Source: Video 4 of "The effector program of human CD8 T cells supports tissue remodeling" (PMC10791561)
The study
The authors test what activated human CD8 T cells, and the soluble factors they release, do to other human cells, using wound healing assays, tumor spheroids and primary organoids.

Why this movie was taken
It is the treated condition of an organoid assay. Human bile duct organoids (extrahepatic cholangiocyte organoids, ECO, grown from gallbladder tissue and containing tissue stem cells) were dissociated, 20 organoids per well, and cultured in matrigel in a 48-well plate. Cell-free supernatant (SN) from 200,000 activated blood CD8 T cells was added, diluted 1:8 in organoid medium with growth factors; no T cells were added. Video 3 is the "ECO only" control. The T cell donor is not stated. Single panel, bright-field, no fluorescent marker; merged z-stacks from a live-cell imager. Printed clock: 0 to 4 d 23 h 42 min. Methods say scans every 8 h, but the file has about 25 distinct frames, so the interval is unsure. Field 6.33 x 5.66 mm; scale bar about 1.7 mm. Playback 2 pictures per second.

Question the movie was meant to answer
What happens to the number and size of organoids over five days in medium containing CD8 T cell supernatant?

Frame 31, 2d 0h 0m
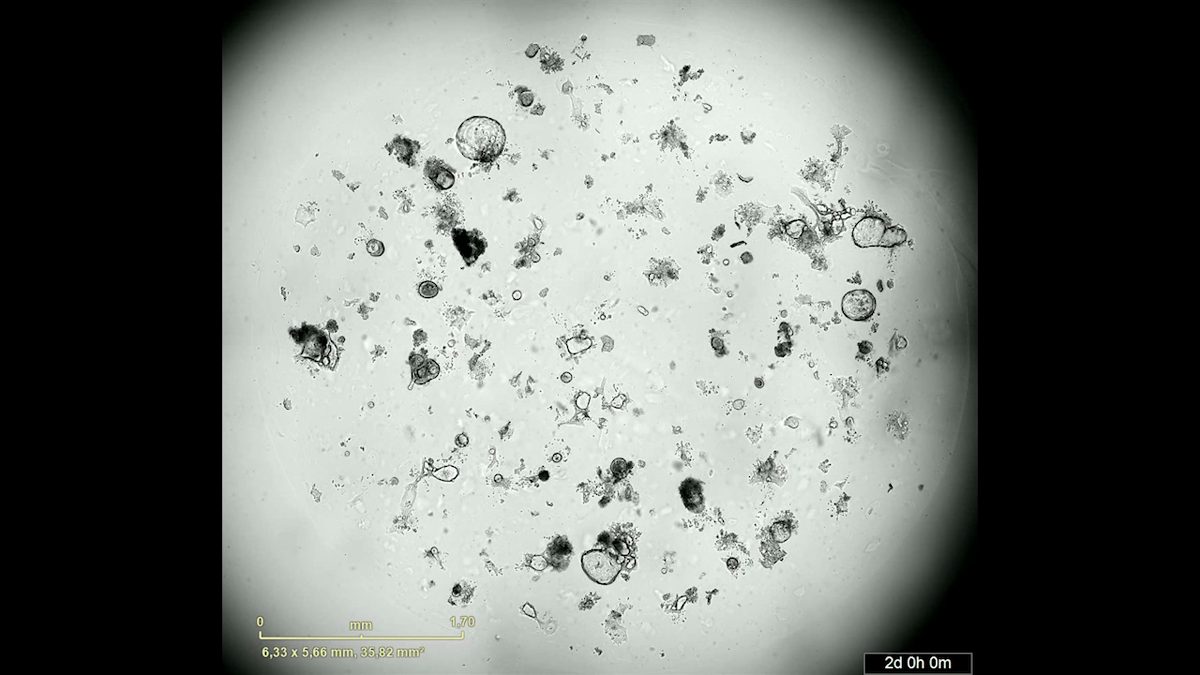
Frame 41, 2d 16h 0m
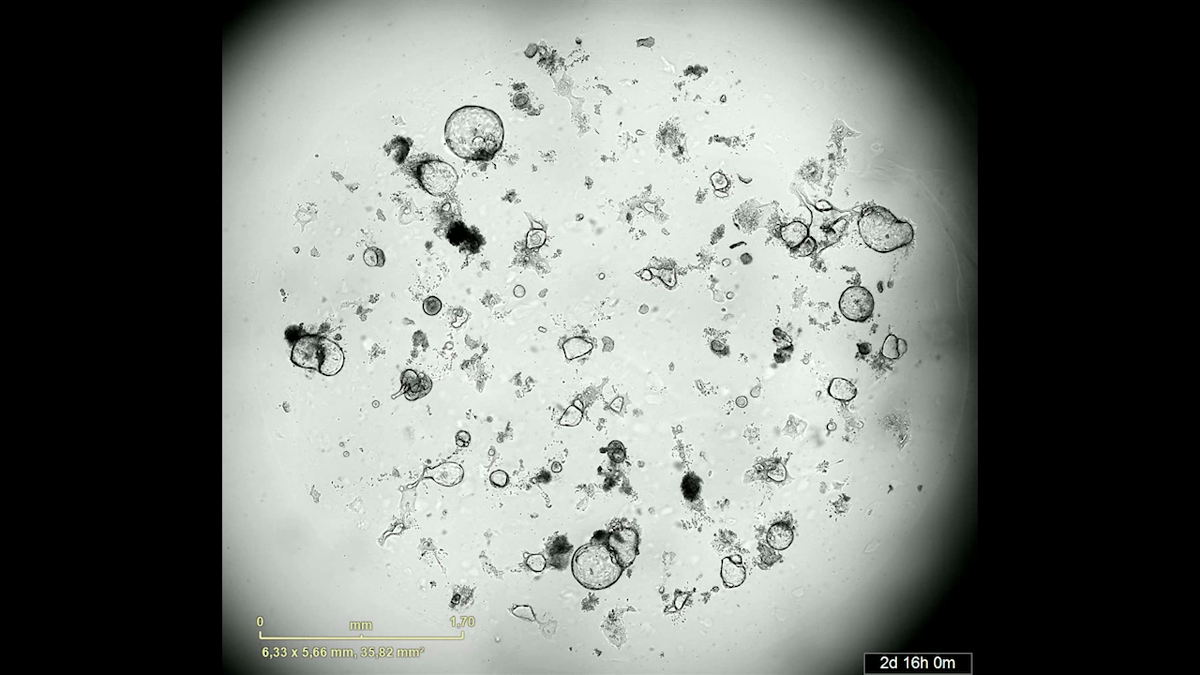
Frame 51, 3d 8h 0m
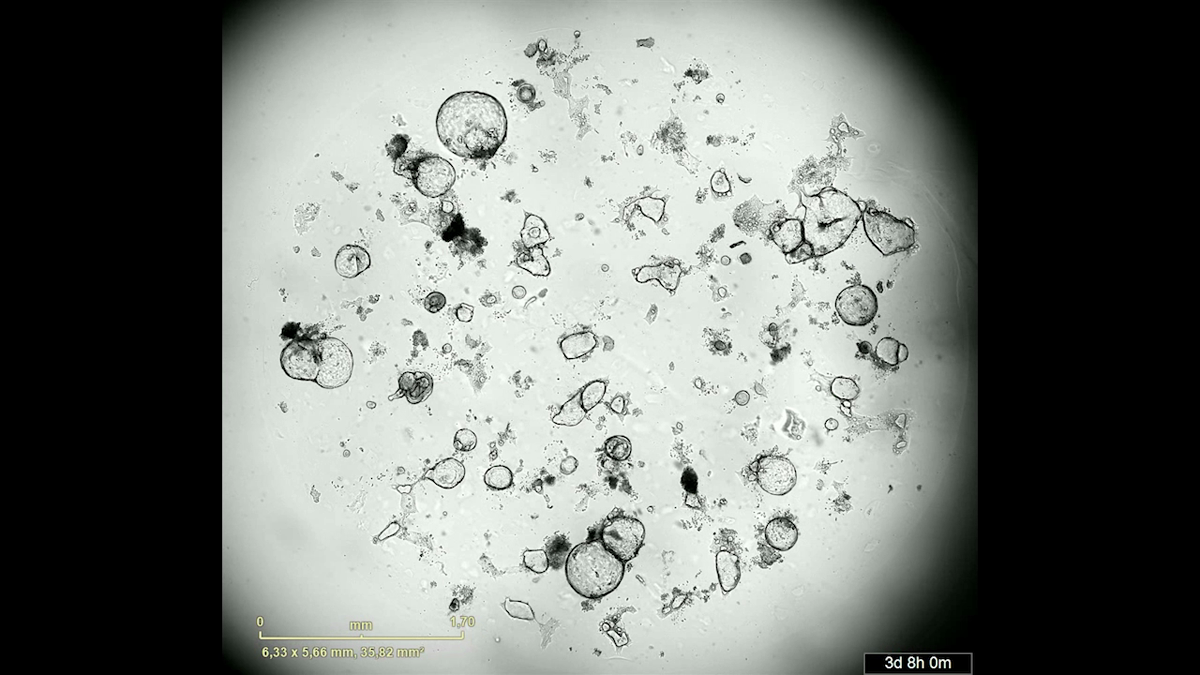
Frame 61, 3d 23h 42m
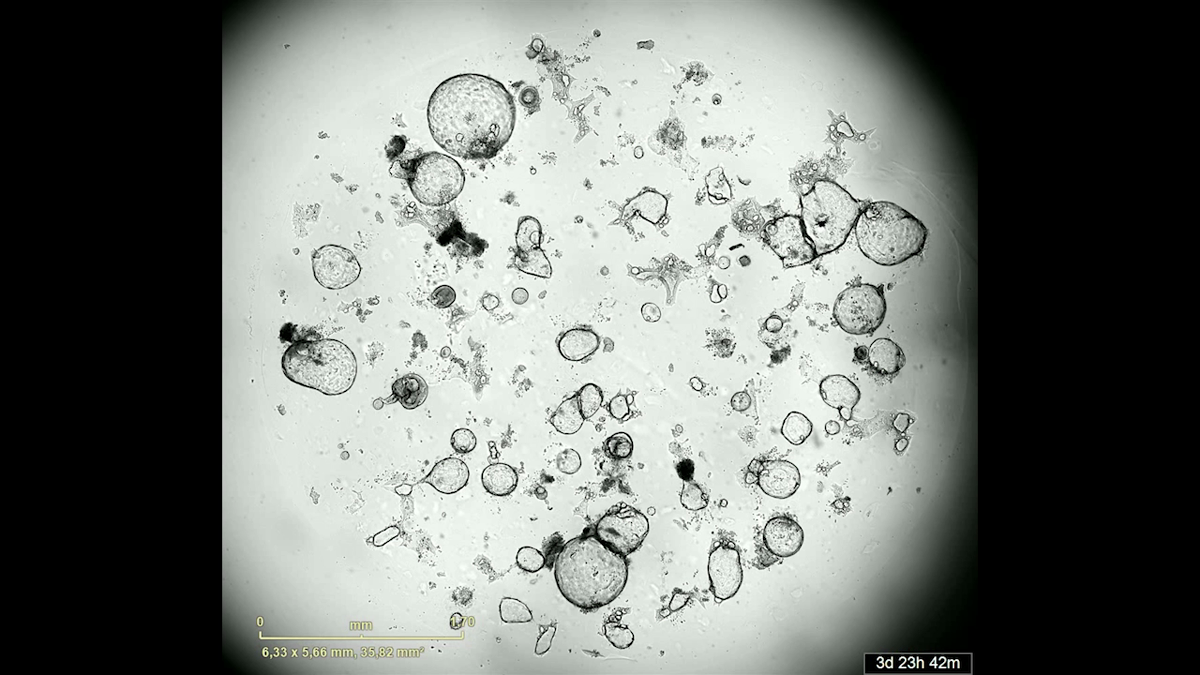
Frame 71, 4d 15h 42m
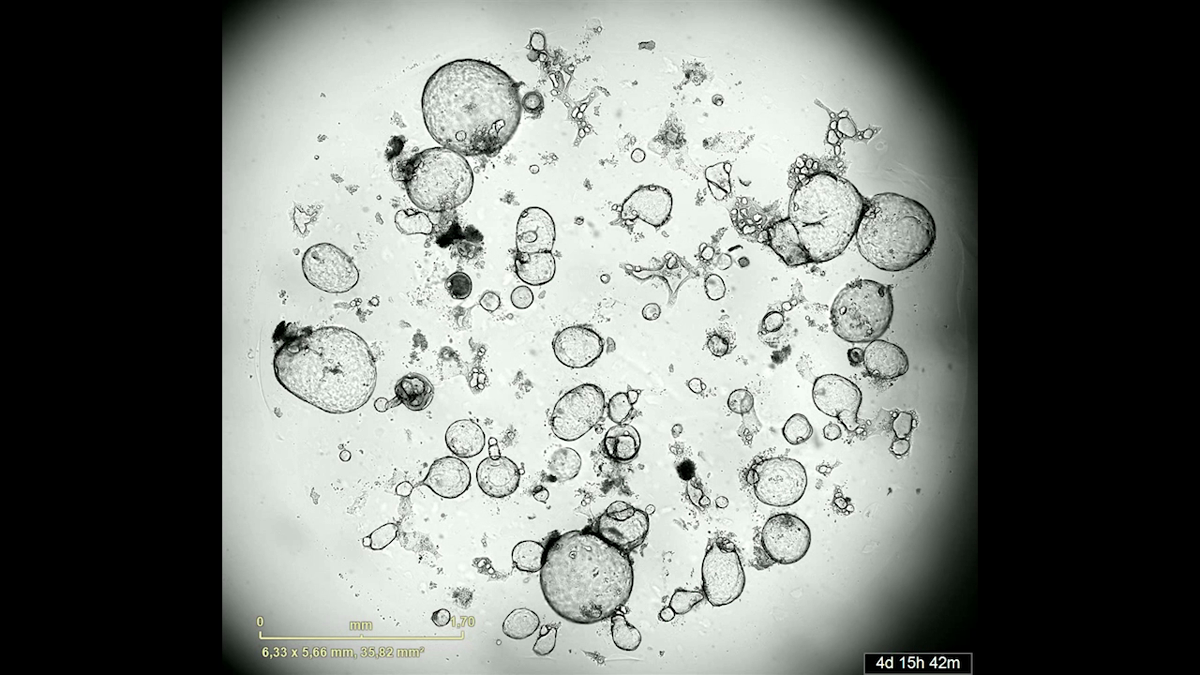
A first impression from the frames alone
Lobes of one organoid join, while cysts that grow into contact mostly stay separate. Frames: the walls that vanish mainly lie between lobes or pockets of one original sheet or mass, such as the two-lobed organoid on the edge mass and the paired organoid near the centre. Cysts that only later press together keep two outlines to the end, including the large chamber and bean-shaped cyst, the largest cyst near the lower edge and its creased neighbour, and a touching trio in the lower part of the well. Known: basal surfaces facing each other should be separated by matrix. Inference: lineage or a shared wall without matrix may decide which lumens can join. The early cyst that lost its small neighbour, and the two-chambered organoid whose septum persists, show that the rule is not absolute.

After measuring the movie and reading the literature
Shared origin is not required for cysts to merge
In a five-day movie of human bile duct organoids, some touching cysts merge and others keep a wall; tracing 12 contacts back to the start found merging in 4 of 6 that began as separate fragments and 3 of 6 that began as one mass, so a shared origin is not required, though the sample is too small to exclude a bias.

What could not be tested comes first: the movie has no laminin or lineage label, so matrix between walls and true clonality are out of reach. "Origin" here means only whether two lobes began as one piece or as separate pieces in the first picture, traced by hand and unblinded across 8 h gaps.

The reader saw something real. Some neighbouring cysts lose the wall between them and others do not. In the paired organoid near the centre the partition falls from 0.57 to 0.15 within one scan, while the wall between the largest lower cyst and its neighbour is still 0.94 deep at the end. Drift and repeated pictures do not explain this.

The proposed rule fails as a rule. Of 12 contacts traced and watched for about a day or until joining, 4 of 6 between separate pieces joined and 3 of 6 within one starting mass joined (p=1.00). The bean-shaped cyst is the product of two pieces that began half a millimetre apart. The centre organoid, offered as one sheet, received a ring that crawled in from about 0.7 mm. A small ring and a sheet at mid-right met and became one cyst. Conversely, the two main lobes of the two-chambered organoid, from one clump, stay walled.

The evidence is not all one way. Two same-mass walls are unsure, and if these are dropped and six late separate contacts are added, the tally becomes 4 of 12 against 3 of 4 (p=0.26), leaning towards the reader. Those late contacts had less time than most joinings took (about 16-40 h), but a moderate bias by origin is not excluded. The wall measure also overlaps between joined and walled cases, so several calls rest on the pictures.

In Video 2, beads from a separate fragment joined a closed cyst, while a late-touching chain did not. The two ECO-only controls have too few contacts, so nothing follows about T cell factors.

The likeliest account is ordinary organoid fusion; why some walls last is untested. One pair stays walled for 64 h, so contact time is not the whole answer. Trapped matrix and fluid pressure remain possible. Lumen continuity is inferred from merged focal planes.

The source paper plots only number and area and does not discuss merging. Colliding organoids that fuse in Matrigel, and the warning that this alters measured size, are published, as are limitation by matrix and breaking of partitions between lumens. Little beyond a human bile duct example is new.

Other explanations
1. Shared origin decides joining (the reader): for, 3 same-mass joinings and many late separate contacts that stay apart; against, 4 of 6 and 3 of 6 above, including the reader's centre example, which is multi-origin. As a rule about 5%; as a weak bias about 30%.
2. Matrix trapped between facing walls blocks joining whatever the origin: consistent with published inhibition by Matrigel; untested, no laminin signal. About 40% as a contributor.
3. Projection of merged z-stacks: may mislead single cases (about 10-15% each; highest for the top-left pocket and right two-chambered cyst). In the bean, centre and edge cases notch and inner wall both go. Lumen continuity is inferred.
4. Fluid pressure breaking partitions, as in MDCK cysts: compatible, untested.

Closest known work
Nearest: PMC6514079 (opened): chicken intestinal organoids in Matrigel move, collide and fuse, three individual organoids into one in a figure; fusion becomes occasional with time; ROCK inhibitor prevents it; authors warn that fusion affects organoid size. Same: separate pieces migrate and join. Differs: species, tissue, no same-mass comparison.
PMC8097322 (opened): mouse airway organoids fuse after a cellular bridge forms, under 10% in full Matrigel, over 90% by day 11 without it. Same: separate organoids fuse and matrix limits it. Differs: engineered aggregates.
PMC12238380 (opened): neighbouring lumens in an MDCK or pancreatic sphere fuse by breaking the partition, over about 60 h in MDCK. Same: wall loss. Differs: lumens of one structure.
PMC6923240, PMC11269295, PMC9741396: listings only, not opened.
Left as new: only an example in human bile duct organoids, with a 12-contact tally.

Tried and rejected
Origin as a rule: rejected. Only-spread-sheets-join rule: weakened by Video 2 beads. Pure contact-time rule: weakened by the 64 h wall of the largest lower cyst. Drift and repeated pictures: not the cause. Wall depth as an automatic classifier: works for centre and edge, overlaps between classes otherwise. Earlier tally of 3/5 versus 3/5: replaced after a whole-well look added one separate joining and one same-mass wall. Control comparison: not testable.

